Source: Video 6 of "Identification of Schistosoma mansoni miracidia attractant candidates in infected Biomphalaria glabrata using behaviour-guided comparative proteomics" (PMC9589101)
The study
The authors film miracidia, the free-swimming larvae that infect the freshwater snail Biomphalaria glabrata, before and after adding snail-conditioned water (SCW) from unexposed snails or from snails at several times after exposure to miracidia. They also compare the proteins in these waters.

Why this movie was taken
It is the representative recording for SCW from snails 3 weeks after exposure. Miracidia hatched from eggs in infected mouse livers were filmed under a light microscope at 15 frames per second, for one minute before and one minute after 2 µl of SCW was added. This recording appears to come from an earlier study that used 200 µl drops on petri dishes. Playback is 2× speed, with many repeated frames; no clock is printed and the moment of addition is not known from the frames supplied. Single panel; scale bar 1 mm. No fluorescent marker is described. Leftover liver particles may be present. The paper does not explain the dark red spot.

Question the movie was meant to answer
Does the number, speed, turning or time in view of the miracidia differ between before and after the SCW is added, and if so how?

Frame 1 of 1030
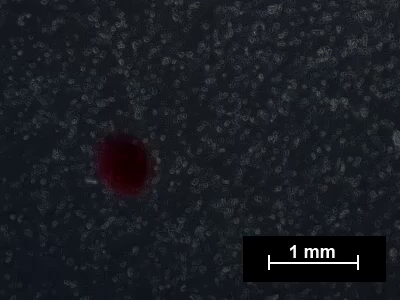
The animals under test are free-swimming *Schistosoma mansoni* miracidia, non-feeding larvae that live on stored glycogen and have only hours to find a snail. Each is roughly 150 µm long and clad in ciliated epidermal plates whose beating drives it forward, while sensory endings, many near the anterior tip, sample the water. In other work, larvae meeting host-snail molecules swim more slowly, turn more and collect near the source (PMC6358113). The experiment asks whether water from snails exposed 3 weeks earlier still evokes this. By then the parasite is normally multiplying as sporocysts inside the snail, usually before cercariae are shed, so infection could have altered what the snail releases.

At the start, few if any larvae are clearly in view. A short bright streak beside the dark red spot, about 0.1–0.2 mm long, is the best candidate for a miracidium, but one still cannot show whether it swims. The many ring-like specks, mostly well under 0.1 mm, are too small and numerous to count as larvae; they are probably residual liver particles. The red spot, about 0.6 mm across, far exceeds a miracidium and is probably a pen mark on the dish, since other recordings of this series carry red marks of other shapes in other places. Presumably this is the pre-addition baseline, but speed and turning need later frames.

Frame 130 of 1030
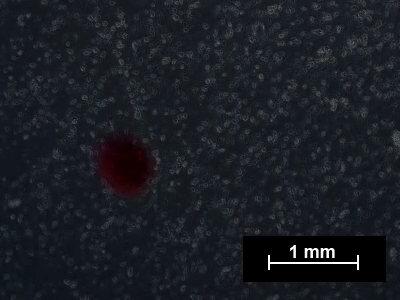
Miracidia cruise straight through this part of the drop, as expected of larvae driven by ciliary beating without a strong local cue. The streak beside the red spot is a swimming larva: within about 1.5 s it moves 1.4 mm and leaves over the nearest margin, while a second larva leaves on the far side. Another enters at one corner about 4 s later and crosses nearly the whole field, 3.7 mm in under 2 s, passing across the red spot. A fourth enters near the end, bends its course by roughly a right angle and is leaving over the margin in the last view, so it is not the first streak's larva seen again.

Followed step by step, with two filmed minutes spread evenly over the distinct frames, these larvae swim at about 2 mm/s, mostly changing heading by only 10–20° per quarter second. About two thirds of the views hold no larva, because each visit lasts only a second or two. The ring-like specks hold their positions, so no bulk flow is carrying the larvae. This is probably still baseline.

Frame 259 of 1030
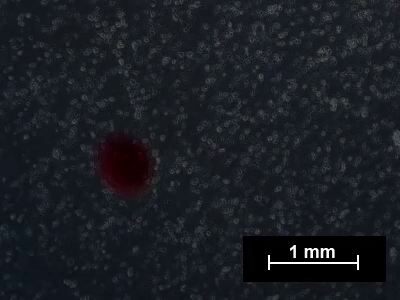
Miracidia pass through quickly, now twice in overlapping pairs, and none lingers. Early in the interval one larva runs diagonally from margin to margin, about 3.4 mm in just over a second, while another enters from the opposite corner and swims along the far side of the field. The area is then empty for about 6 s. Late in the interval two larvae overlap again: one enters at a corner and leaves across the field at about 2.5 mm/s, while the other comes the opposite way, at about 1.6 mm/s, and passes straight across the red spot. Both have left by the end.

Their opposing headings show that each propels itself, and the specks stay put, so no bulk flow of the drop is evident. The larva keeps its course as it crosses the spot, dimming beneath or above it, so the spot neither attracts nor blocks it. Near-straight runs with small changes of heading, and empty gaps between visits, are what searching larvae do here without a host cue. The brief doubling is probably chance.

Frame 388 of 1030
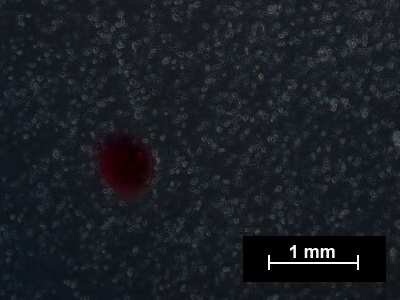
Miracidia are still only passing through, with no sign that larvae are gathering or lingering here. One enters at the start and swims 3 mm across the field in little over a second. Apart from a touch at the margin, the area is then empty for about 8 s. A cluster of visits follows: one larva crosses from margin to margin, bending round and over the rim of the red spot, while a second runs the other way on a straight diagonal of 3.3 mm and a third cuts across near its start. All leave within 2–3 s.

The two fast larvae travel at about 2.5–2.8 mm/s and the one at the spot at about 1.9 mm/s, all with small changes of heading. The larva at the spot does not stop or double back, so passage there again means nothing more than a shared path. A pale, larva-sized patch at the margin stays put throughout, so it is more likely debris than an active miracidium. Occupancy remains low, with about two thirds of views empty. If the two filmed minutes are split evenly, this is still baseline, before SCW.

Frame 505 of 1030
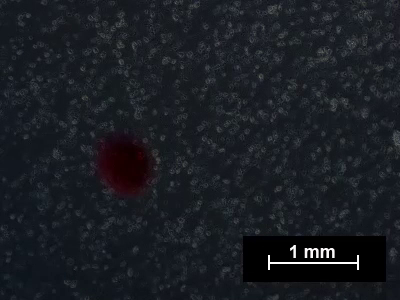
Miracidia are still crossing this part of the drop without staying. Early in the interval one larva swims 3.7 mm from margin to margin in about 4 s, at roughly 1.7 mm/s, passing across the red spot, while a second briefly cuts the same side of the field. Much later a third clips one corner at about 2.3 mm/s. All keep nearly constant headings, as expected of larvae cruising on their ciliated plates. For the last 4–5 s no larva is present. The larva-sized pale patch noted earlier has still not moved, which supports debris.

This nears the midpoint, so if the two minutes are split evenly, the baseline is about to end. The specks keep their positions, so nothing shows the stirring that adding 2 µl might cause. The likely baseline is now well defined: about seven views in ten are empty, larvae come singly or in pairs for up to about 2 s of continuous tracking, swim at about 2.2 mm/s, and rarely change heading by more than 45° in a quarter second. Longer stays, slower swimming or sharper turns after SCW would stand out against it.

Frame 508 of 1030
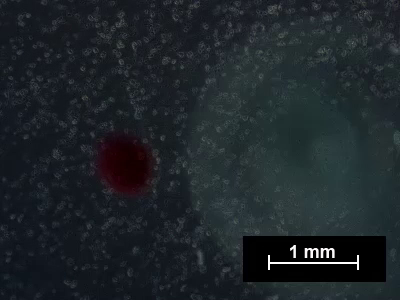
The larvae are probably about to meet the snail-conditioned water, because a large, blurred pale disc, over 2 mm wide, has come in and shifted within a fraction of a second. It is far too big and defocused to be an animal or the spreading liquid, and is best read as the pipette tip above the drop. Its arrival near the midpoint supports earlier notes being baseline, but release of the 2 µl cannot be seen.

Settled specks still show through much of the veil in their old places, so no stirring is evident. Once released, the water would be diluted about 100-fold if fully mixed. Proteins diffuse only slowly over millimetres, so flow from dispensing would largely decide which larvae meet it first, probably in uneven patches.

A new slender body, about 0.2 mm long, lies just outside the disc's edge, probably a passing miracidium. A single view cannot show a response, and the veil may hide others.

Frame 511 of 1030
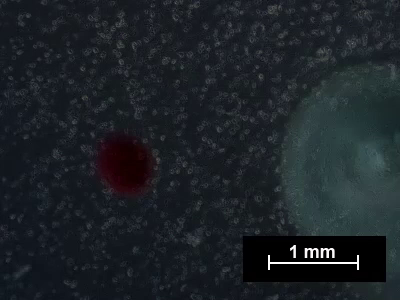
The pipette tip appears to be moving across the drop while miracidia keep swimming beneath it, with no change in behaviour yet attributable to SCW. In about a quarter to a third of a second, the disc's near edge retreats about 1 mm from the red spot, far faster than protein could diffuse, and it becomes brighter and better defined. That fits a tip changing position or height, though whether liquid has been released remains hidden.

The specks it uncovers lie in their old places, so any flow has not disturbed the settled material. It may still be moving water higher in the drop.

The slender body near the disc is a swimming larva: it has advanced nearly 0.3 mm, roughly along its own long axis, to a place where no patch lay before, and looks fainter, probably because it has changed depth. A second larva, about 0.2 mm long, now lies near the opposite margin, about 2 mm away and too far to be the first. A third body is partly visible at the margin beside the tip and has shifted by about a quarter of a millimetre, so it is probably a miracidium too. None reverses in this step.

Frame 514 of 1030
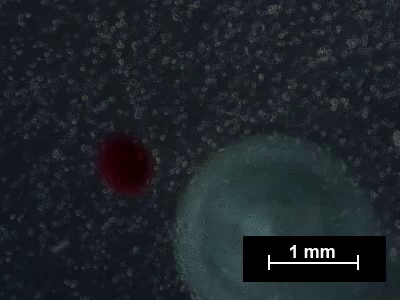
At least one miracidium is actively swimming as the tip continues to move. The pale body near the margin opposite the tip has advanced about 0.5 mm, and its long axis lies nearly along that path in both views, as expected of a larva driven anterior-end first by its ciliated plates. Repeated images make these the next two distinct ones, about 0.23 s apart if the two filmed minutes are spread evenly, so it swam at roughly 2.2 mm/s. That matches the baseline cruising speed, with no obvious turn.

The tip's blurred disc shifted about 1.3 mm in one step and now covers the place where the other larva was last seen. Uncovered specks remain in place, so again nothing settled has been stirred. Whether SCW has been released is still unseen, and this straight path, well over 1 mm from the disc's edge, serves better as a reference than as evidence of a response.

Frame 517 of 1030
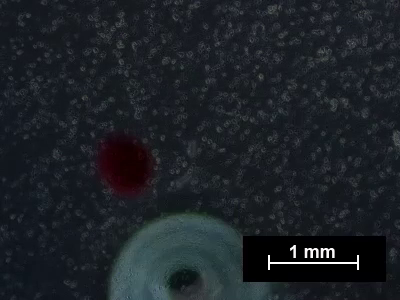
Two miracidia keep swimming on nearly unchanged headings as the tip comes close. The pale body from the previous view can be followed through two further positions, about 1.6 mm in all, always roughly in line with its own long axis. Steady forward thrust from its ciliated plates is the likeliest cause, since the settled specks it passes stay put. Its first step, about 0.6 mm, is close to an ordinary cruising stride, but the second, nearly 1 mm, is too long for one, so a moment of footage was probably dropped as the tip descended rather than the larva having sped up.

The second body, about 0.2 mm long and at an angle to the first, lies roughly 0.35 mm away. It is on the line the larva near the tip was following before the disc hid it, so it is probably that animal. The disc is now smaller and sharper with a dark central bore, which strongly supports a pipette tip, probably lowered toward the drop. Both larvae are within 1 mm of its rim, but their headings were set before the tip moved here, and SCW release remains unseen, so this closeness is not evidence of attraction.

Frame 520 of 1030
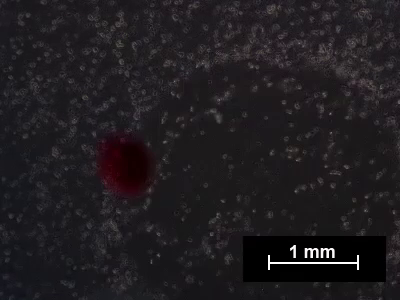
The drop has now been stirred, most likely because the tip dispensed the snail-conditioned water, although the liquid itself cannot be seen. Just beforehand, two miracidia were still swimming on diverging headings, advancing about 0.4 and 0.5 mm roughly along their long axes, with no reversal. By the next view the tip has gone and specks have been swept from a patch over 2.5 mm wide, crowding along its far border while those beyond stay put. In the recording with plain Milli-Q water, the tip also vanishes between two views and leaves the same kind of cleared patch, so the patch reports the mechanics of dispensing and not SCW, and a moment of footage may be missing.

The specks are therefore loose particles. The pale patch that stayed at the margin has also gone, so it was debris that the flow carried off. The red spot tints the tip passing behind it, as a mark on the dish would.

Neither larva can now be identified with confidence. The same flow could carry miracidia, so their early absence or displacement would not yet demonstrate a chemosensory response.

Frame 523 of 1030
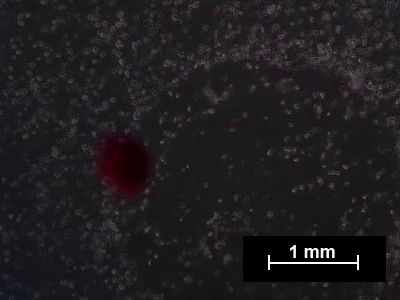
At least one miracidium is probably swimming again within the stirred patch, now presumably alongside freshly added snail-conditioned water. A pale body about 0.16 mm long, between the red spot and the crowded border, has moved about 0.25 mm, roughly along its own long axis and toward that border, while the specks beside it keep their places. Propulsion by its ciliated plates explains this better than being carried by flow. A second blurred patch inside the far border has also shifted about 0.2 mm and is probably another larva, though the crowded specks hide its outline.

The cleared area persists. Many specks have not moved and others have slipped by less than 0.1 mm, mostly toward the red spot, so near the bottom the disturbance has largely died down. Any SCW present should now spread by residual currents, larval stirring and slow diffusion.

Both bodies moved about half as far in this step as baseline larvae do, which corresponds to roughly 1 mm/s. That could be an early slowing, but one step just after a jet of liquid cannot separate a response from recovery or from swimming partly up or down.

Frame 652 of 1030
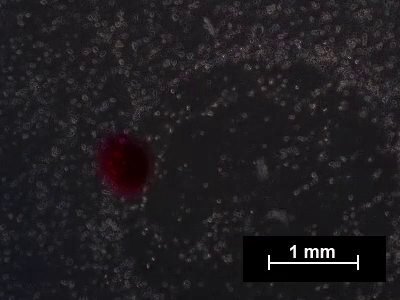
Miracidia now stay and turn in this part of the drop instead of cruising through it, the response expected if the snail-conditioned water keeps larvae nearby. The two bodies from the previous view do not leave. One zigzags along the patch's edge near the red spot, and the other follows the far border and then circles inside the cleared area on a loop about 1 mm wide. Each can be followed for about 6 s, whereas baseline larvae were tracked for about 2 s at most. Others join them, so most views hold two to four larvae.

Swimming has changed as well: typical speed has fallen to about 1.2 mm/s, and larvae commonly turn by about 40° per quarter second, four times the baseline. Miracidia steer by flexing the body, and several are visibly bent as they turn. Slower, more winding paths lengthen each stay, which explains much of the higher count without needing a directed approach from afar.

Plain Milli-Q water also brings a short-lived rise, slowing and turning for about 10 s in its own recording, so the earliest part here could be mechanical. The later part, with larvae looping through the patch 15 s after the tip has gone, fits that explanation poorly. Specks shift only locally, so continuing flow near the bottom is unlikely.

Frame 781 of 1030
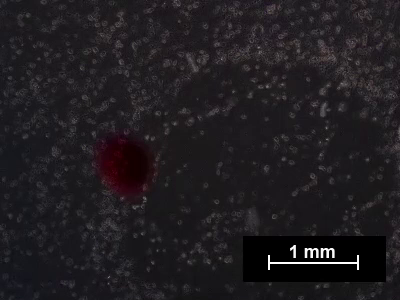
Miracidia keep using this part of the drop far more than before the addition, and they keep turning, so the response outlasts the disturbance of dispensing. Views hold two or three larvae on average, up to about six, with one empty gap of about 1.6 s early on. In the Milli-Q recording occupancy, speed and turning had returned to baseline by this delay, so flow that brought larvae in once no longer explains the difference.

Swimming is at about 1.5 mm/s, still well below the baseline 2.2, and larvae turn by nearly 30° per quarter second, with a quarter of the turns over 45°. Midway, two larvae pass close together at the patch's edge. One appears to swim out across the crowded border, hook round and head back past the red spot, while the other arcs through the patch before leaving. Such turn-backs are how miracidia in other work hold themselves near host molecules (PMC6358113), and here bent bodies accompany them.

Larvae are spread over both the cleared patch and undisturbed specks, so easier viewing is not the reason for the higher count, and no focal source is evident. Specks shift only locally, perhaps nudged by passing larvae.

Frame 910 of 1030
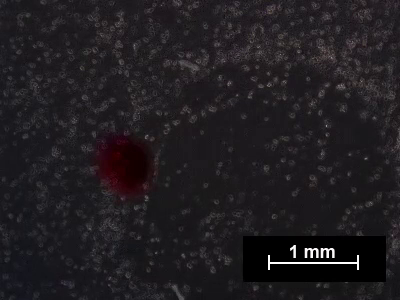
Miracidia remain at the raised level, with no further build-up and no return to baseline: almost every view holds two to four larvae, and the area is never empty. None settles or arrests. Typical speed is about 1.5 mm/s, and more than a quarter of the turns exceed 45°, so the slower and more winding swimming has lasted roughly 45 s since the addition.

Paths are mixed. One larva follows a loop near the lower border of the field and comes back almost to its starting point, while others cross the field in long, gently bending runs. Late in the interval a larva rises through the cleared patch at under 1 mm/s and swims out over its border. The cue may therefore be weakening or patchy, or larvae may respond to different degrees. Some bodies are much blurrier than others, probably because larvae swim at different depths, so counts may miss some.

A short chain of specks within the patch loses its middle at the moment a larva swims across it, while specks around it hold position. Contact with the larva, or the current from its cilia, displaced them, which argues against renewed bulk flow.

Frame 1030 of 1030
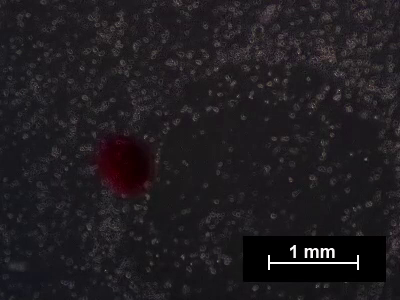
Miracidia are still swimming and turning through this part of the drop as the recording ends, with no final build-up and no sign of settling or arrest. Views hold about two larvae on average, with only about a second empty partway, so occupancy remains several times the baseline a minute after the probable addition.

Behaviour varies between larvae. One crosses the whole field on a path over 5 mm long at about 1.7 mm/s. Another swims past the red spot, hooks sharply beyond it and stays there, bent, until the end. A third, more rounded body travels about 4 mm along the side of the field at a steady 0.5 mm/s, hardly turning, and is still in view at the close. It may be a contracted or weakened miracidium, or one swimming near the surface, but its outline is too blurred to tell. Its slow pace lowers the average speed here, so late slowing should not be read as a deepening response of all larvae.

Larvae therefore slow, turn more and stay longer after water from infected snails is added, whereas the recording with plain Milli-Q water returns to baseline within about 10 s. The snails probably still release something the larvae detect 3 weeks after exposure, though one recording cannot show how consistent this is.

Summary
Miracidia swim by beating cilia on their epidermal plates and steer by flexing the body. In other work, host-snail molecules slow them and make them turn more, keeping them near the source (PMC6358113). If the two filmed minutes are spread evenly over the frames, frames 1–505 (about 0–59 s) are baseline: larvae cruise through singly or in pairs on nearly straight paths at about 2.2 mm/s, and about 70% of views are empty. At frames 507–521 (about 59–61 s) a pipette tip arrives and leaves while at least two larvae swim on beneath it without reversing. Settled particles are swept from a patch over 2.5 mm wide, which plain Milli-Q water also does in its own recording, so the patch reports dispensing; a moment of footage may be missing. From frame 523 to the end, larvae stay and turn. Two loop near and inside the patch for about 6 s each, others join, and occupancy holds at two to three per view with few empty moments. They neither settle nor keep accumulating.

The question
Yes, this recording differs before and after. Mean number in view rises from about 0.4 to 2.4, and empty views fall from about 70% to 5%. Median speed falls from about 2.2 to 1.4 mm/s. The typical change of heading per quarter second rises from about 10° to 28°, and turns over 45° rise from about 6% to a third. Total time in view rises several-fold; the longest tracked stays lengthen from about 2 s to 6 s or more, though linking crowded larvae is uncertain. The Milli-Q recording shows a similar but smaller disturbance for about 10 s and then returns to baseline (about 0.5 in view, 2.1 mm/s, 14°). Here the change persists to the end, so mechanical disturbance alone is an unlikely cause. The recording with water from unexposed snails gathers far more larvae, so 3-week water looks active but weaker. Each condition is one recording, and the number of larvae in each drop is unknown.

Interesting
Larvae slow and turn but keep moving throughout, and the count levels off within seconds (frames 523–1030). Longer residence through winding paths could explain this without directed approach. Confidence is moderate. Comparing arrival rates with stay lengths in replicate drops would separate retention from attraction.

One rounded body crosses about 4 mm at a steady 0.5 mm/s with hardly a turn (frames 963–1030), while its neighbours swim faster and hook. It could be a contracted or weakened miracidium, or one at the surface. Confidence is low. Higher magnification would show its shape and ciliary beat.

A chain of particles loses its middle just as a larva swims across it (frames 837–839), while surrounding particles hold still. Larvae can thus move nearby particles by contact or ciliary currents, and perhaps mix dissolved cues over short distances. Confidence is high that the larva did it and low for the mixing. Tracer beads around swimming and immobilised larvae would test this.

